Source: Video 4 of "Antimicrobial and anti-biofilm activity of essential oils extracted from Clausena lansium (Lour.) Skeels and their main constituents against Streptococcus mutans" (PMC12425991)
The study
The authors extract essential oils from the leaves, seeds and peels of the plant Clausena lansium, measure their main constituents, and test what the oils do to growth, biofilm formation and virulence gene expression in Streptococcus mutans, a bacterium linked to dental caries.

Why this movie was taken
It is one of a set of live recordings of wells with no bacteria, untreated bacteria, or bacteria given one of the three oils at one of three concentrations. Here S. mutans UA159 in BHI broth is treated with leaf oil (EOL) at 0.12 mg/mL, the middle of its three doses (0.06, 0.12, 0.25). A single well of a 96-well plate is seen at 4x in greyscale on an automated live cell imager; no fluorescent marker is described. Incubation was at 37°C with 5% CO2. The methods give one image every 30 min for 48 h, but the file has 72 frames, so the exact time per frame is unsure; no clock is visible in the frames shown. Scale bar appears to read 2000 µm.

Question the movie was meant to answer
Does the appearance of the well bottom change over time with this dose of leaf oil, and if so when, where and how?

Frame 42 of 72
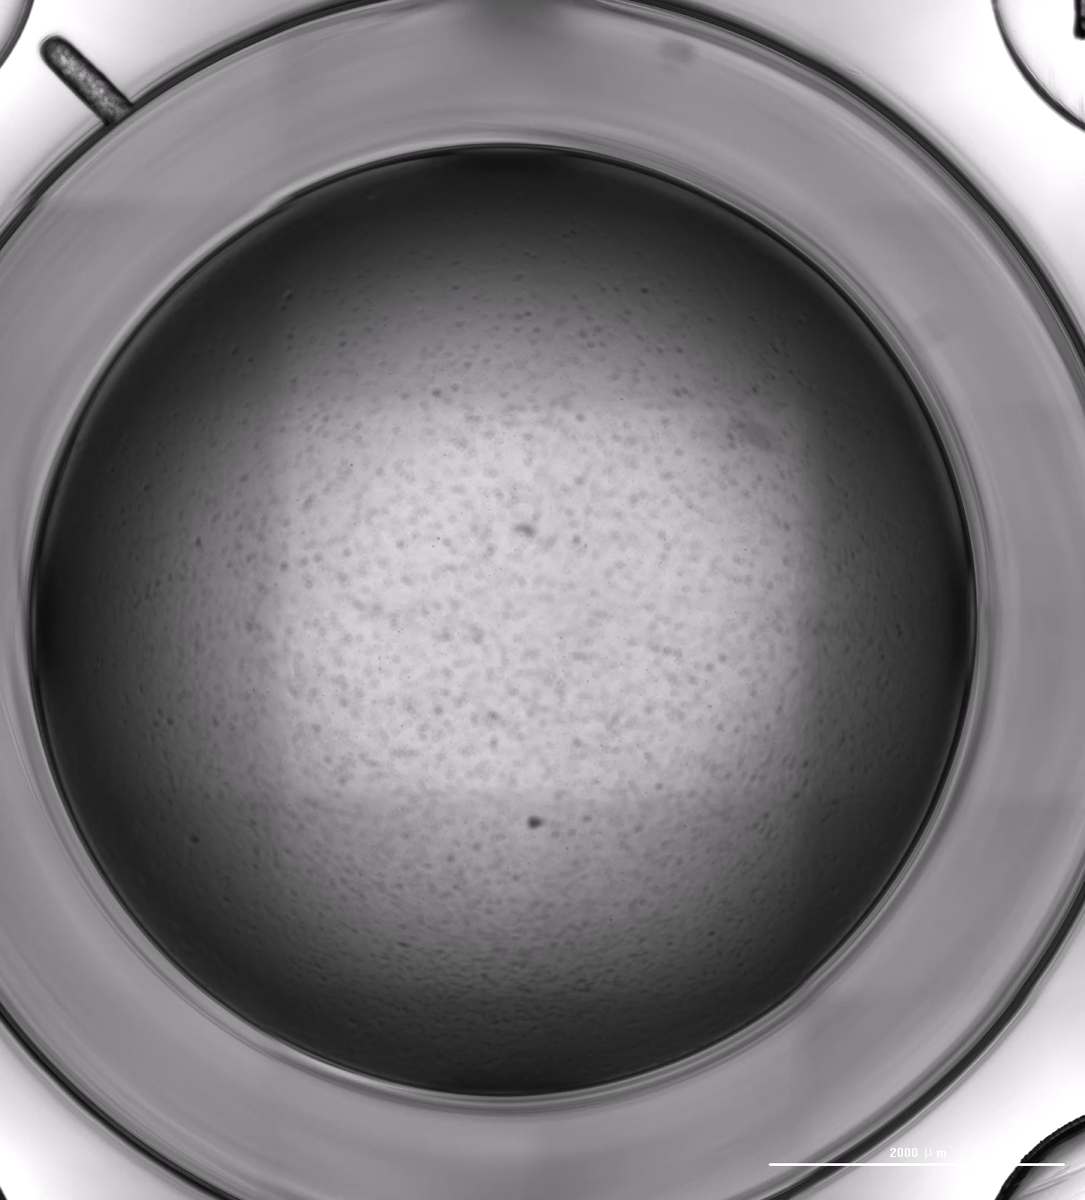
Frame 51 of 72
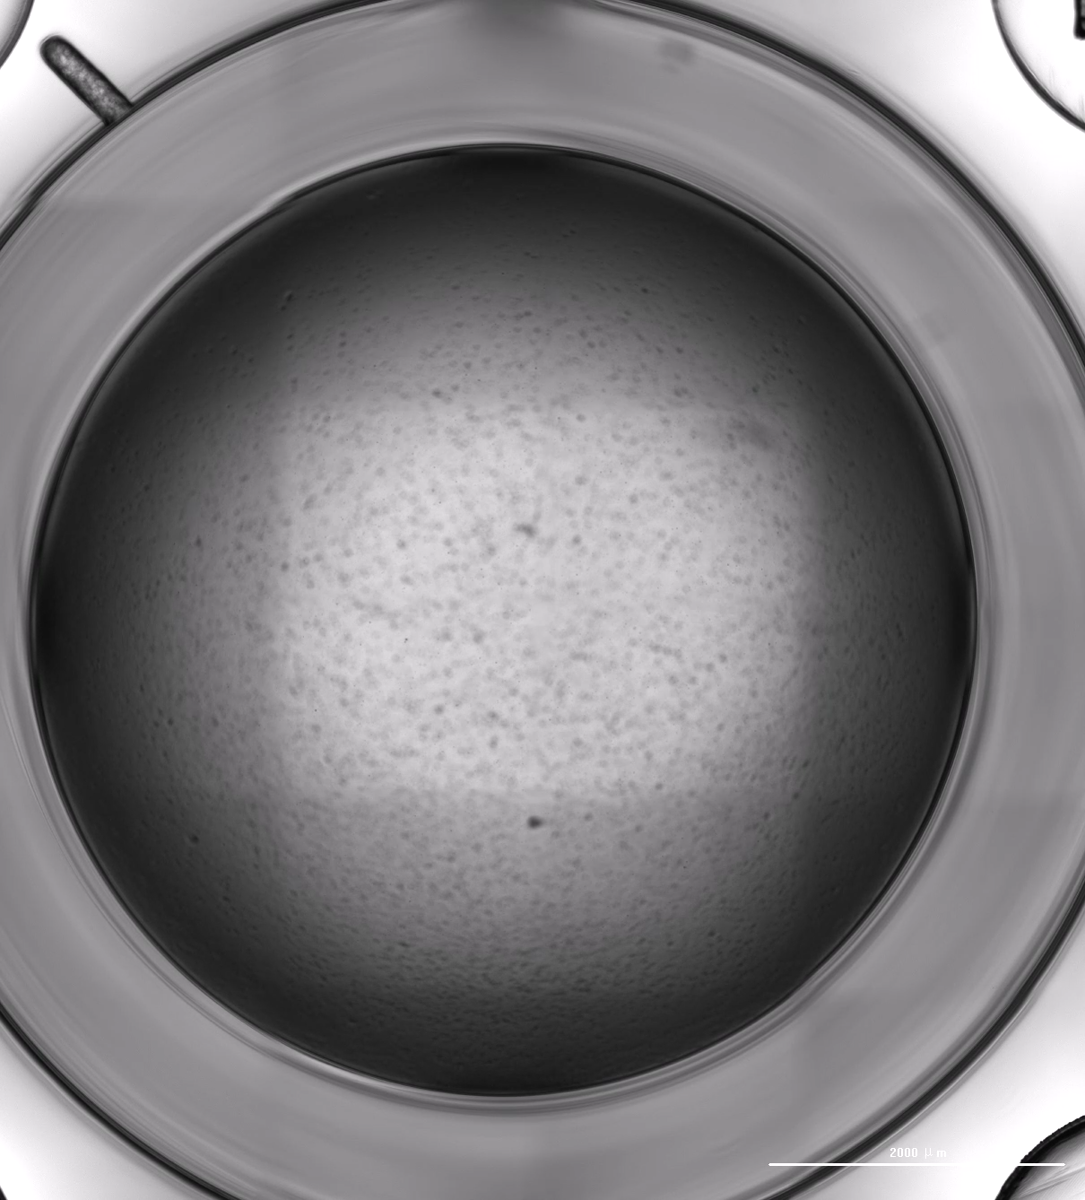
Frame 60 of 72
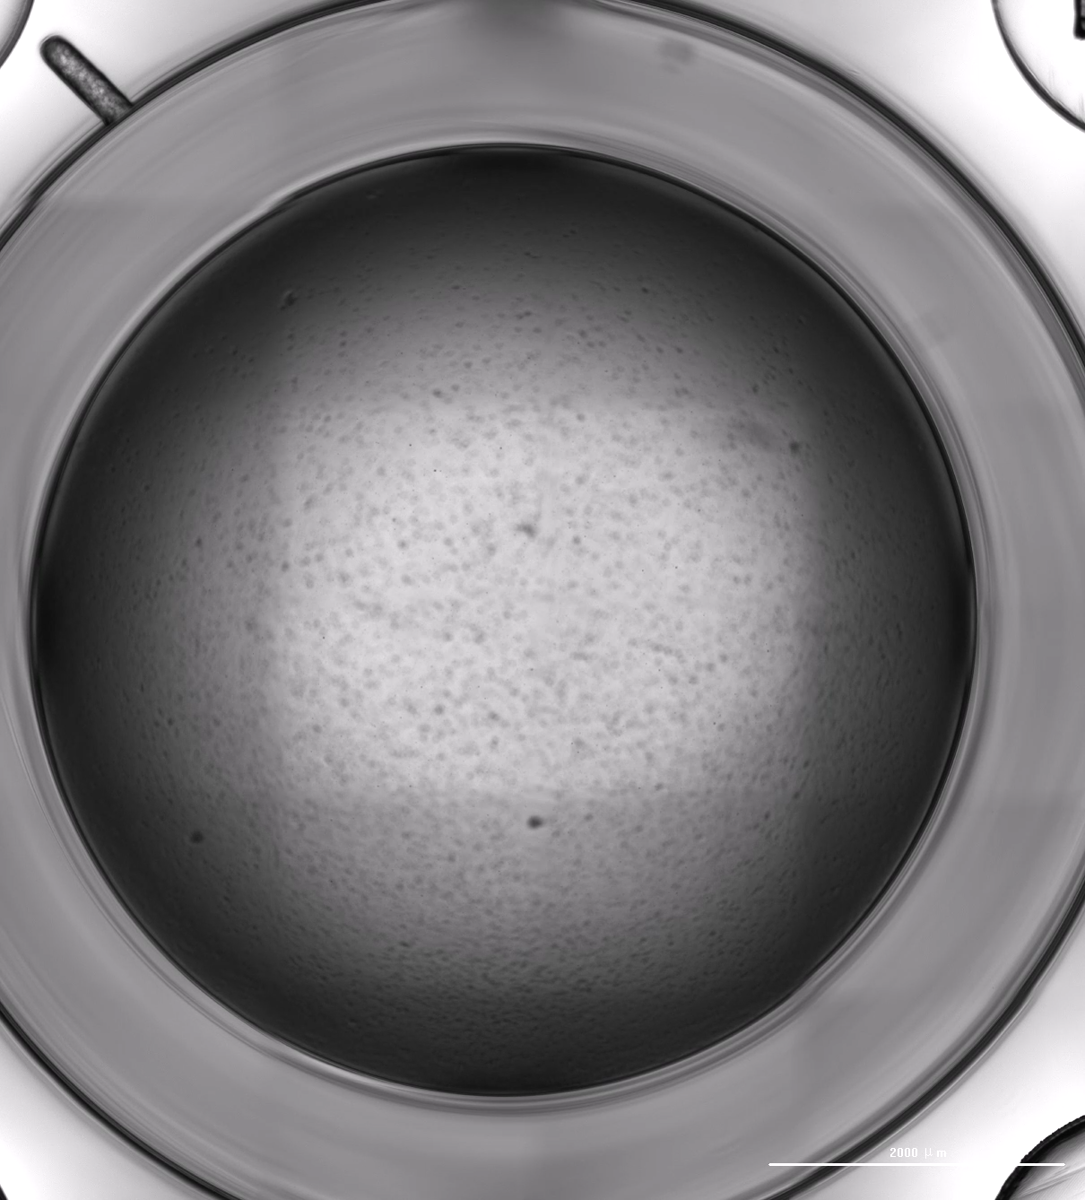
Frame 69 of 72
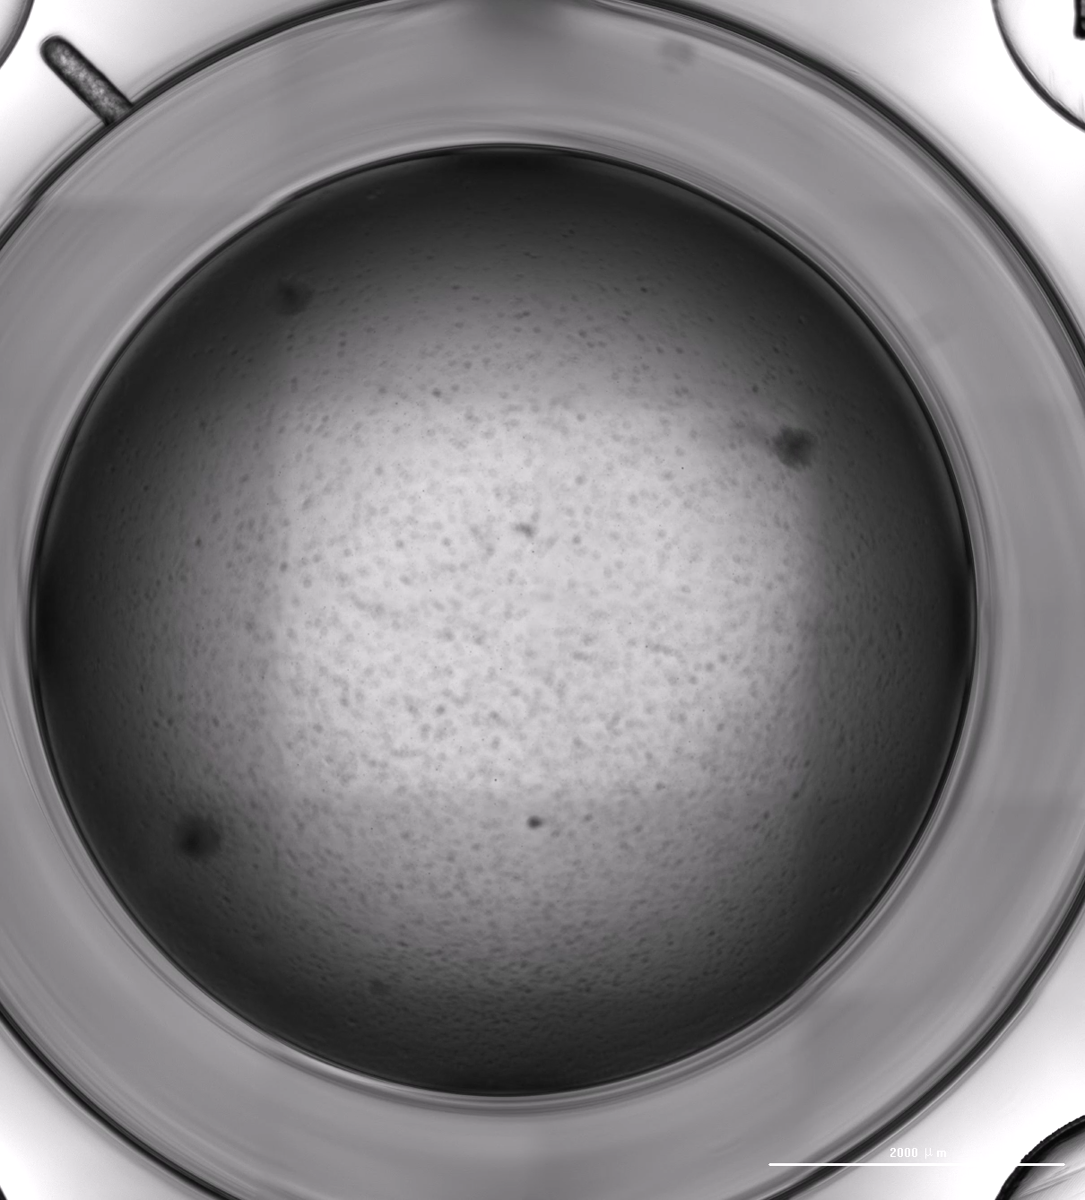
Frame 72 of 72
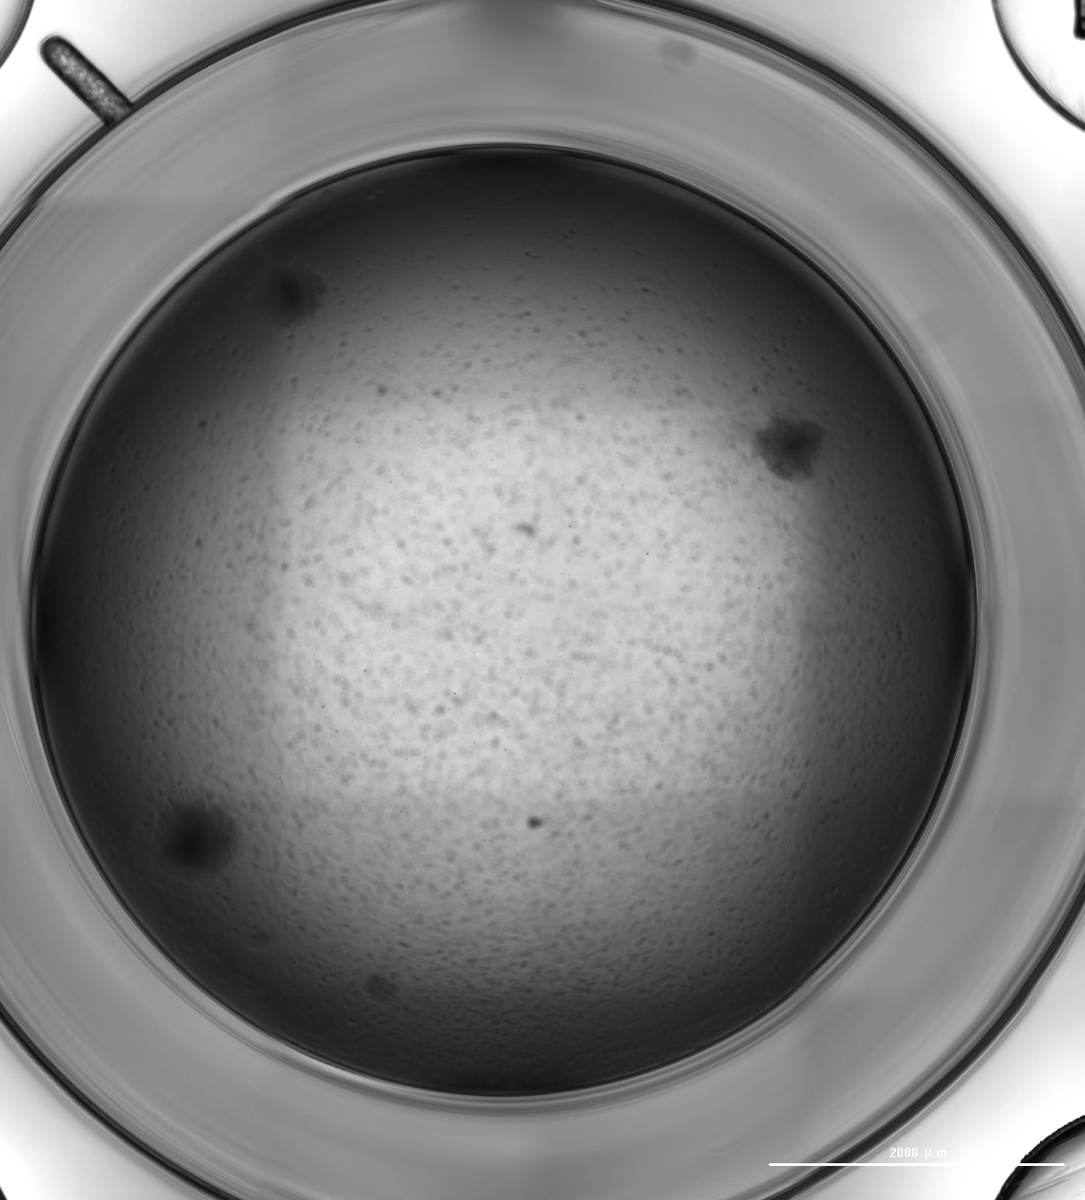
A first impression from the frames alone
Late, isolated outgrowth in a well at the oil dose the authors call the MIC. Seen: after about 50 frames with no enlarging object, a few bodies darken and widen in place and reach roughly 400-600 µm by frame 72, while the soft specks, the large dark body and the central smudge do not enlarge. Known: an MIC is usually read once, after a fixed incubation, often by turbidity, and such a reading would miss growth this late and this local. Inference: the dose delays visible growth and does not abolish it, either because rare cells tolerate the oil or because volatile components are lost. The start may be earlier than it looks. At about 15% widening per frame, a body near 90 µm at frame 60 extrapolates back to about 10 µm near frame 44, and to single-cell size well before that.

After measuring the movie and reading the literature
Late, isolated clumps at the stated inhibitory dose
In one well at the lowest leaf-oil dose said to stop the tooth-decay bacterium, six dark clumps appear very late and grow fast, most likely surviving bacteria whose growth was postponed rather than abolished; the authors' own figure already shows the four largest.

What cannot be tested comes first: no one plated the bodies, retested the MIC, measured remaining oil, or supplied a second movie at this dose. Identity, viability and cause are therefore inferred.

In this one well of Streptococcus mutans with leaf oil at the stated MIC, six bodies grow in place late in the film. The first two become detectable at about frames 51-53, the last two at about 67; the old dark body and smudge do not enlarge. Five of six pass a stricter size test; the largest three end at 526, 477 and 375 µm. The four that could be fitted expand exponentially. The observation is real, with smaller sizes than stated for most bodies. The field is not inert beforehand, since fine specks thicken over the first 20-25 frames and then level off.

The comparison wells, one each, favour bacterial growth. Untreated is dark by frames 8-12; half the dose ends with 55 dark regions, this dose with 5 at the same threshold, twice the dose with none, and the blank has no growing body. Seed oil at its own MIC gives 7 regions with similar onset.

Does the dose slow colonies that do appear? Four of four fitted here double in optical density faster than the median of 10 of 11 at half MIC, in six of six analysis settings. Against this: one well per dose, absolute rates shift with threshold, the largest half-MIC body repeatedly failed to fit, and half-MIC bodies are thicker. The safe statement is that no residual slowing was seen. Fading oil is possible, but later-starting half-MIC colonies are not consistently faster, and the MIC well's brightness hardly changes. Long-lag survivors explain the staggered onsets as well. Stable resistance is not needed.

The paper already holds most of this. Its MIC means no visible colonies at 16-24 h; by my inferred 40 min per frame the bodies appear after about 33 h. The MBC is about twice the MIC, and biofilm inhibition at MIC is 95.23%, so survivors are expected. Figure 2 shows four of the six bodies at 48 h and bodies in all three MIC rows; the abstract says formation was greatly delayed. Delay under oils and varied single-cell MICs are known elsewhere. Left unreported are count, onset and expansion rate, and the remark that a later reading would raise the MIC.

Verdict: true observation, delay supported, mechanism undecided, already displayed by the authors.

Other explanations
1. Oil activity fading (evaporation, sorption), letting survivors resume. For: the MBC well's brightness ratio rises 1.49 to 1.81 while the blank stays 1.72-1.73, perhaps a clearing haze, though settling would do the same; evaporation from unsealed plates is recognised. Against: at MIC the ratio rises only 1.40 to 1.45; within half MIC, later-starting colonies do not grow consistently faster (2.2-3.1 steps for starts at frames 33-47, no order), which fading oil alone might predict; oil not measured. Probability it contributes 0.45.
2. Tolerant cells or aggregates with long individual lags. For: 6 bodies with onsets spread over about 15 frames; B and C (2 of 6) start at an existing dark speck. Against: A, D, E, F (4 of 6) have no distinct seed; lag of single cells not seen. Compatible with 1. Contributes 0.5.
3. Heritable resistance. For: few foci. Against: many similar bodies at half MIC, none at MBC, similar onset in a second oil. No retest. 0.08.
4. Contaminant. Against: graded by dose, no growing body in blank. Identity untested. 0.05.
5. Oil precipitate. Against: 0 regions at twice the oil, exponential growth. 0.02.
6. Focus or stitching artefact. Against: fixed positions, controls flat. <0.01.
7. Rim preference. 5 of 6 lie at r/R above 0.7, F at about 0.56; EOS MIC bodies reach 0.47 and half MIC 0.25. Not supported.

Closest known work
PMC12425991 (source, opened): nearest. Figure 2 displays the bodies and the text says delayed. Left as new: only the count, onset and expansion rate.
PMC12024878 (opened at passages): oil blend lengthens lag at sub-MIC, 2 to 4 h. Same: delay. Differs: bulk OD, other species, and generation time lengthens as well.
PMC9023358 (opened at passages): 48 h sub-MIC disinfectant kinetics; MIC and MBC called static; latent cells adapt or die. Differs: other agent, no foci imaged.
PMC7039976 (opened at passages): isogenic E. coli has a spread of single-cell MICs. Differs: antibiotic, droplets.
PMC7766725 (opened at passages): volatile loss and vapour transfer in unsealed plates. Supplies rival 1; no time-lapse.
PMC4777736 (search listing only): hyper-resistant E. coli after oil constituents; a lead only.

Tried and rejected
Rejected: drift, stitching, repeated frames; precipitate; rim preference. Rate comparison repeated at 3 thresholds and 2 backgrounds: order holds, absolute values do not. Some half-MIC fits over wide ranges in a check were poor (R2 down to 0.751) and are not used. Faster growth at later clock time within half MIC: not found. The field is not static before frame 50: speck texture rises 0.026 to 0.049 by about frame 20-25 and then levels; EOS MIC likewise; not at MBC. Settling and limited early growth cannot be separated. Searches found no time-lapse of foci under essential oil, but match titles and abstracts only.

